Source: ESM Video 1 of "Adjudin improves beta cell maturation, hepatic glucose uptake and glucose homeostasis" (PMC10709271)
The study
The authors destroy the insulin-producing beta cells of zebrafish larvae with metronidazole (3 to 4 days post-fertilisation, dpf), let new ones form, and test what adjudin does to beta cells and glucose control.

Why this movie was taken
It is the control (DMSO, solvent only) for live calcium imaging of regenerated beta cells. The larva was in DMSO for 1 day after ablation and imaged alive at 5 dpf. Genotype: Tg(ins:GCaMP6s);Tg(ins:H2BmCherry);Tg(ins:Flag-NTR). Red is H2BmCherry, a histone-tagged (nuclear) marker of beta cells; green is GCaMP6s, a calcium sensor in beta cells, brighter when calcium rises. One confocal focal plane per islet, about 2 s per frame. In these experiments 200 mmol/l glucose is added to the medium during recording. The frames carry labels: 'DMSO' at the start, 'KCl' and '27 min' at the end. The paper does not describe the KCl step. The first frame shows red and green, the last only green. No scale bar is visible in these two frames.

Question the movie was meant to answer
What is the calcium signal in regenerated beta cells of a control larva, and does it change when glucose is added?

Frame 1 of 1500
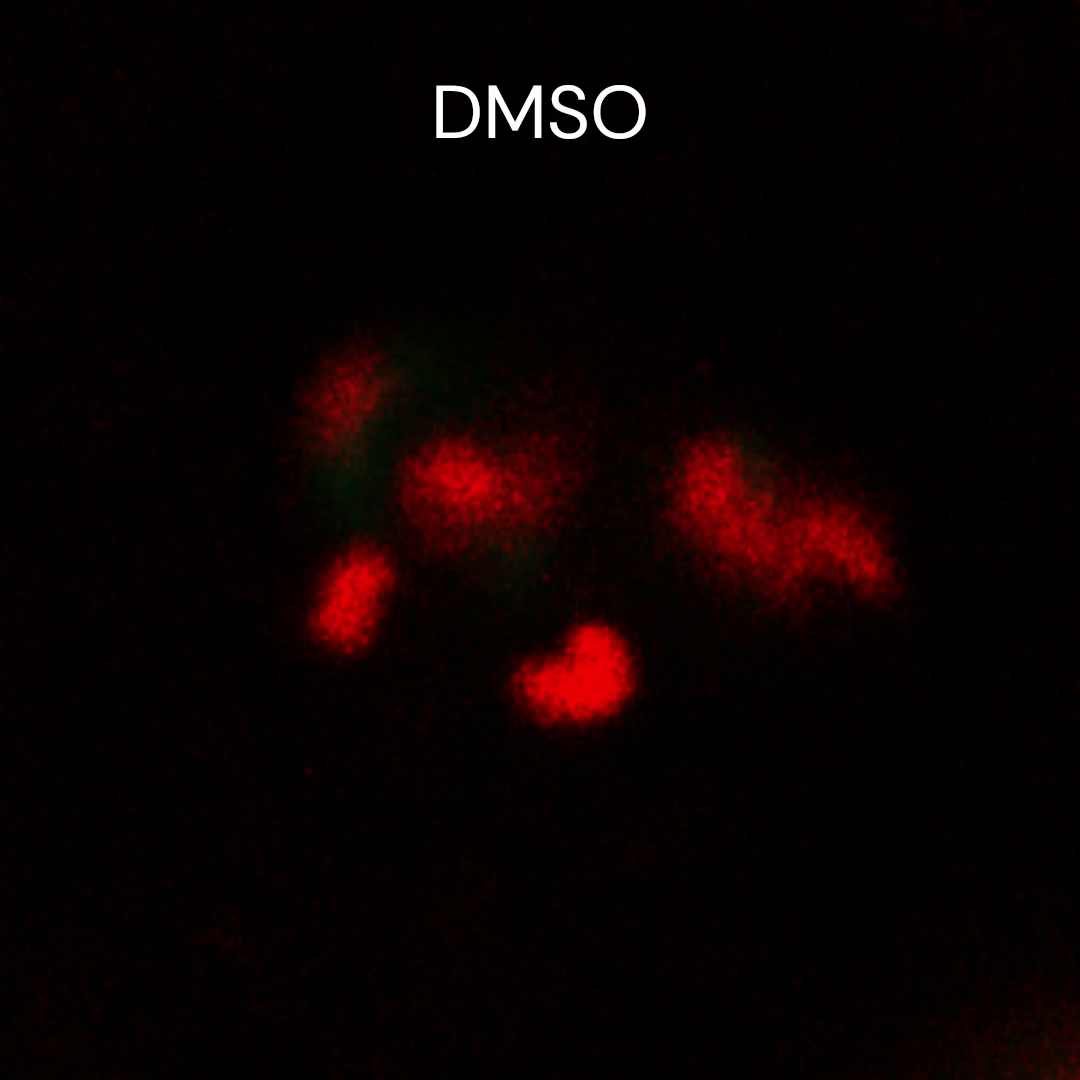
The larva is rebuilding its pancreatic islet one day after losing most of its beta cells, which died when their nitroreductase (NTR) turned metronidazole into a toxin. H2BmCherry marks a sparse, loose group of roughly six to eight nuclei in this plane, fitting an islet still short of beta cells. Some could be survivors, since the insulin promoter labels old and new cells alike and a stable histone tag can persist. The brightest, two-lobed signal may be two overlapping nuclei or one irregular nucleus.

In mature beta cells, glucose enters and is metabolised, ATP rises and KATP channels close. The membrane then depolarises, voltage-gated calcium channels open, and the calcium that enters triggers insulin release. GCaMP6s reports that calcium step. Added glucose will test the whole chain; KCl, probably a positive control, depolarises the membrane directly and bypasses metabolism.

At this moment the cells appear to be at rest: GCaMP6s is barely detectable, only a faint haze in the presumed cytoplasm beside a few nuclei, with no cell clearly lit. Low calcium is the likely reason, but weak sensor expression in young cells or cytoplasm outside the focal plane would look similar. A response to KCl would help separate these, and one frame cannot exclude spontaneous pulses.

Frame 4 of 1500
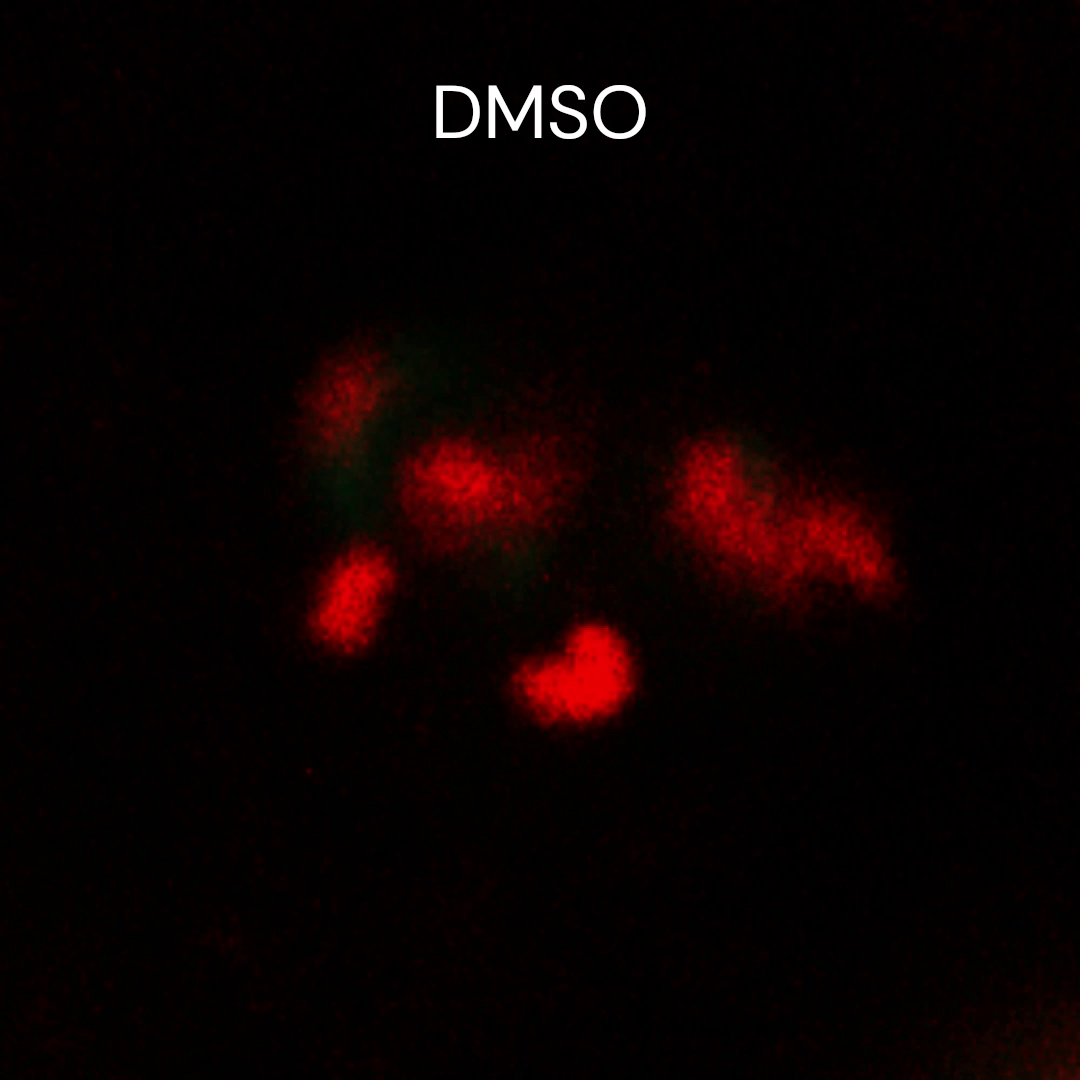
The beta cells show nothing new here, because this is the same single image held as a title: GCaMP6s and every H2BmCherry nucleus are identical to the opening view, so no time has passed for the cells. The image therefore gives one moment of resting-looking calcium and cannot serve as a baseline over time. It neither shows nor excludes spontaneous calcium pulses, and it says nothing about whether the islet is steady in the focal plane.

What it does add is a map. The H2BmCherry nuclei mark where beta cell bodies lie in this plane, and the faint GCaMP6s haze sits beside only some of them, so later calcium changes can be assigned to groups of cells. The two-lobed nuclear signal could still be one irregular nucleus or two overlapping ones.

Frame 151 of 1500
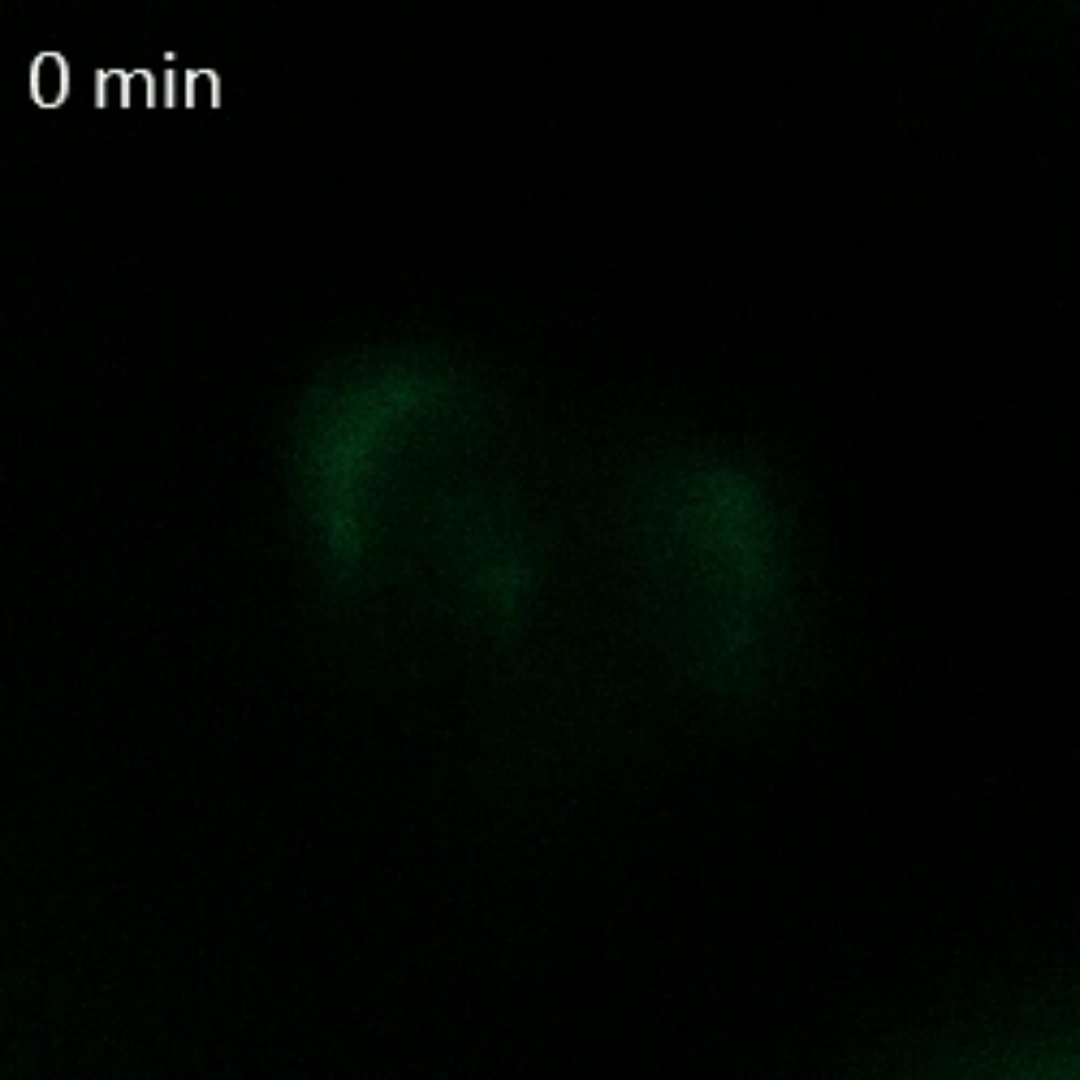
The beta cells are at or near baseline as the clock reads 0 min, with a low, uneven GCaMP6s signal and no cell strongly lit. The sensor forms a crescent beside the upper-left nuclei, a weak patch by the central nucleus and a broader patch at the right-hand group. These sites largely match the earlier haze, as expected for cytoplasm around nuclei, since GCaMP6s is mostly kept out of the nucleus. No clear signal appears around the brightest, two-lobed nucleus, so that cell may have low calcium, little sensor or cytoplasm outside this plane.

The signal is more than twice as strong as in the title image, but H2BmCherry is no longer shown and tissue outside the islet looks several times brighter too, so a display change explains this better than a calcium rise. No glucose label is visible, and the clock's zero could mark either the start of recording or glucose addition.

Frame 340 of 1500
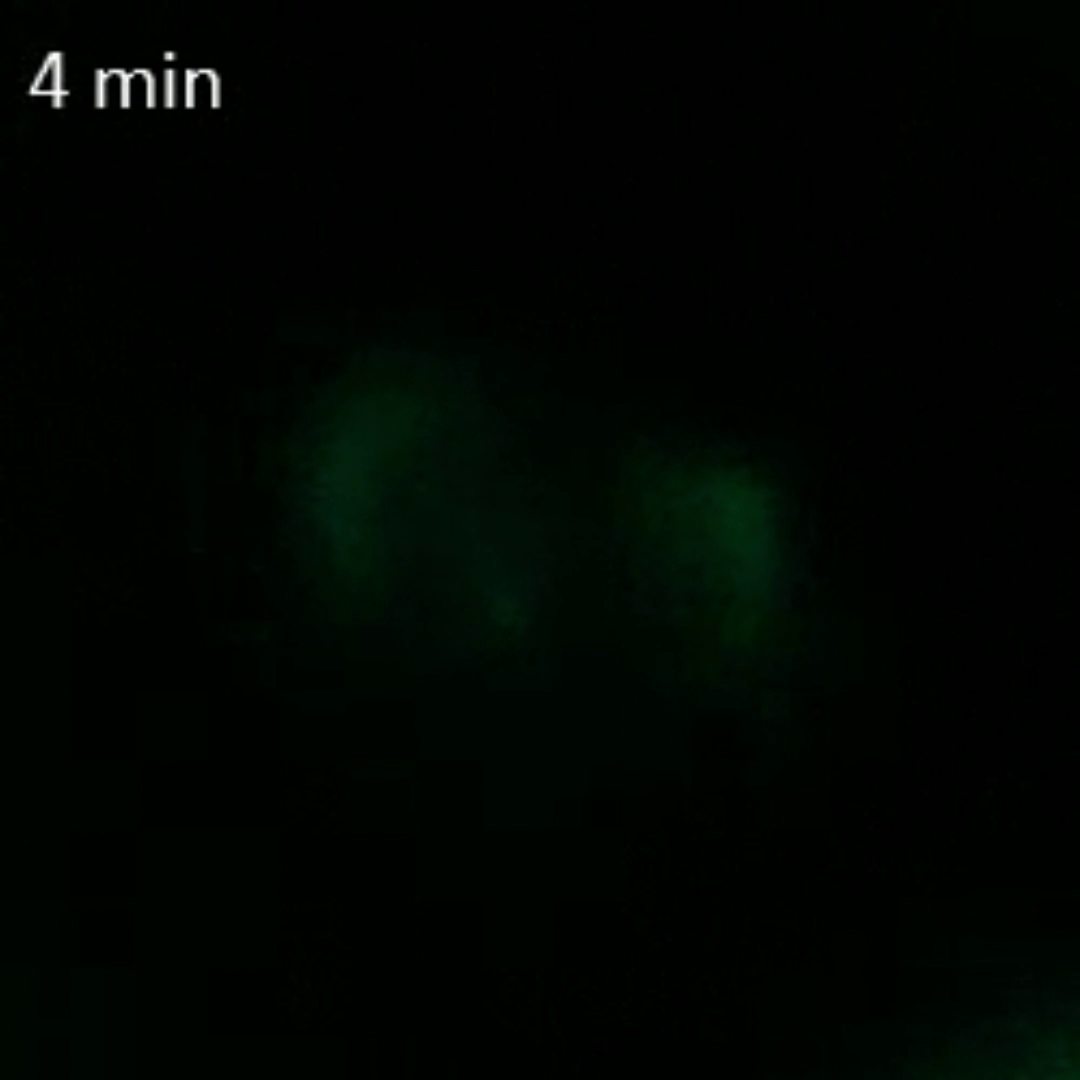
The regenerated beta cells show no sustained, islet-wide calcium rise over these four minutes, but one of them probably gives a brief pulse. In the first half minute GCaMP6s in the lower part of the right-hand group roughly doubles, then drops by about half within some ten seconds. The islet stays in place, and the left crescent and the tissue outside keep their brightness, so a short calcium transient in one cell explains this better than a focus change. In other work, unstimulated larval beta cells show only rare spontaneous activity (PMC6300091).

The slower changes look mechanical. The islet slides sideways and back around 2 to 3 min, the left crescent and central patch nearly vanish and then reappear, and the tissue outside brightens as they fade. Gut contractions or a slight shift of the larva probably carried cells through the single focal plane. The right-hand group ends slightly brighter and the left crescent dimmer, so I would not read those opposite changes as independent calcium control.

No glucose label has appeared, so this cannot be called a failed glucose response.

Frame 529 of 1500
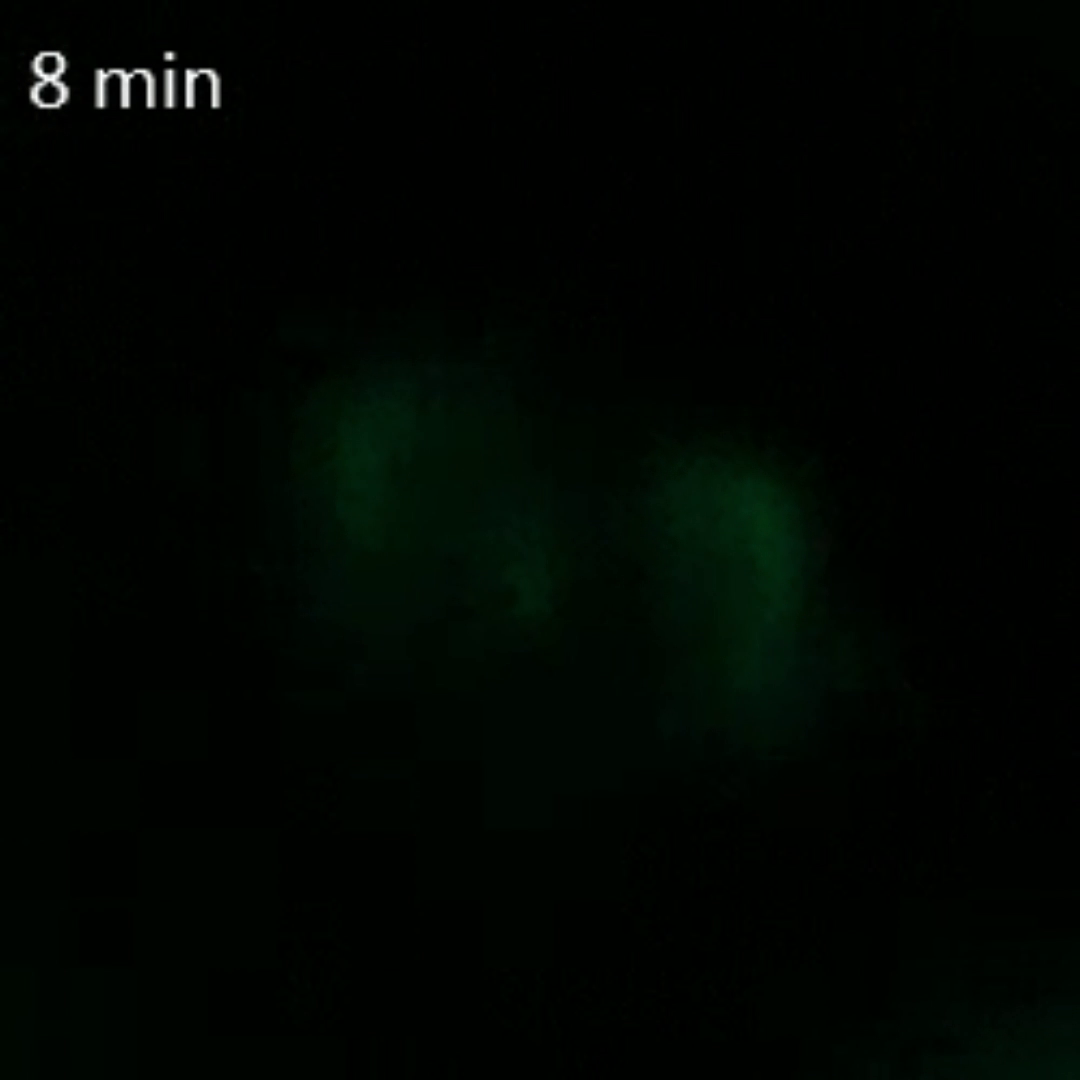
The beta cells still hold their calcium near baseline: from 4 to 8 min GCaMP6s stays dim in the same places and the islet's total signal varies by only a few percent, with no stepwise rise and no wave passing between groups. Steady low calcium is what cells show when KATP channels keep the membrane polarised and pumps balance any leak, but membrane potential is not measured here.

The lower part of the right-hand group keeps appearing and fading, irregularly and often within half a minute to a minute, while its upper part barely changes. A single cell with spontaneous calcium pulses could do this, as in the first half minute. Here, however, the lower part tends to dim when the islet slides and the tissue outside brightens, so a cell moving in and out of the focal plane accounts for at least some of it.

With no glucose label yet, the interval could be baseline or an absent response.

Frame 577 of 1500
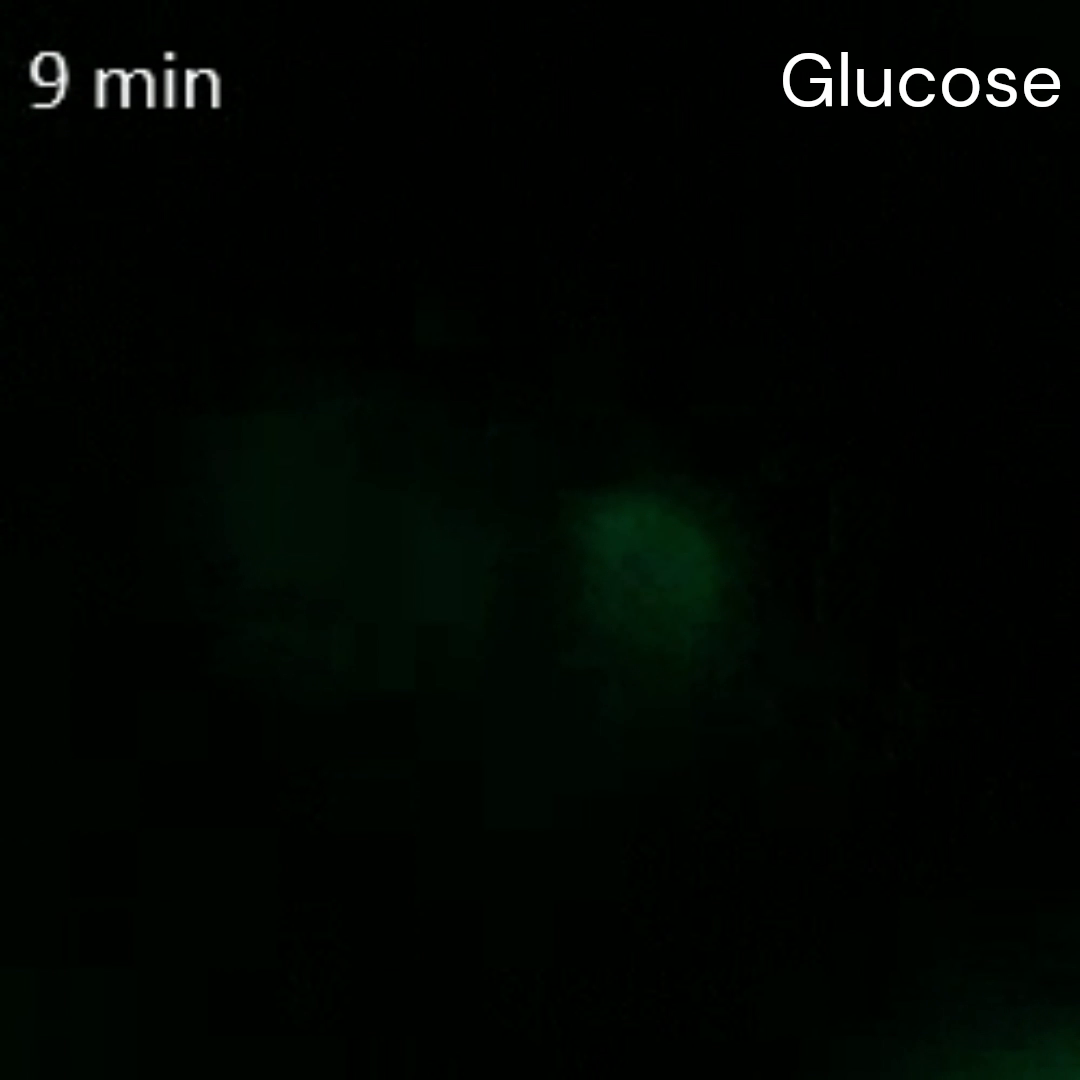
The larva has now been given glucose, and its beta cells show no clear calcium response yet. The label first appears at 9 min, so clock zero was not glucose addition and the preceding minutes are baseline: low GCaMP6s with no sustained rise.

As the label appears, the whole islet is displaced, the left crescent and central patch almost vanish, and the right-hand group becomes compact and rounded without clearly brightening. Tissue outside the islet brightens too. A shift of the larva or focal plane, probably from adding the solution, explains this better than calcium falling in some cells. The lower part of the right-hand group had already been fading and partly returning beforehand, so its loss is not a glucose effect.

A delay would be expected: glucose must enter the larva, reach the islet and be metabolised before KATP channels close. The coming minutes are the real test, although fewer cells may now be in view.

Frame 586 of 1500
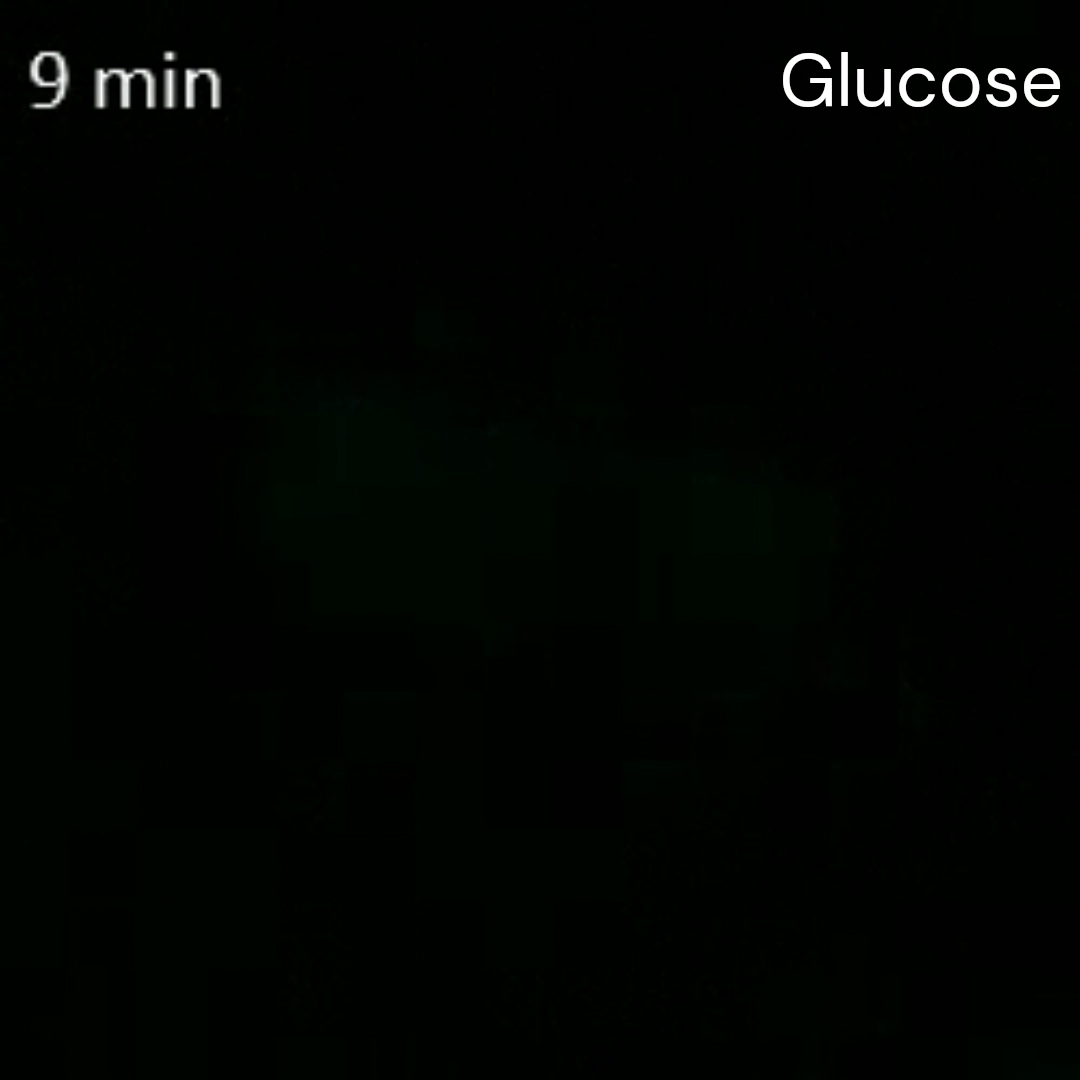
The beta cells have probably left the focal plane, so their calcium cannot be read just after glucose was added. Within the same clock minute, GCaMP6s in the right-hand group fades from a distinct rounded patch to almost nothing. Only a very faint, blurred residue remains there and on the left, too coarse to assign to cells.

In mouse islets, glucose can briefly lower calcium before raising it, as new ATP drives calcium pumps into the endoplasmic reticulum. That is an unlikely explanation here, because the signal falls far below the earlier baseline and the brighter tissue outside the islet disappears too. A shared loss points to the larva or the focus moving as solution was added. Strong glucose might also shift tissue osmotically, but this is a guess.

This darkness therefore shows neither inhibition nor cell death, and an early calcium response could be missed until the islet returns to focus.

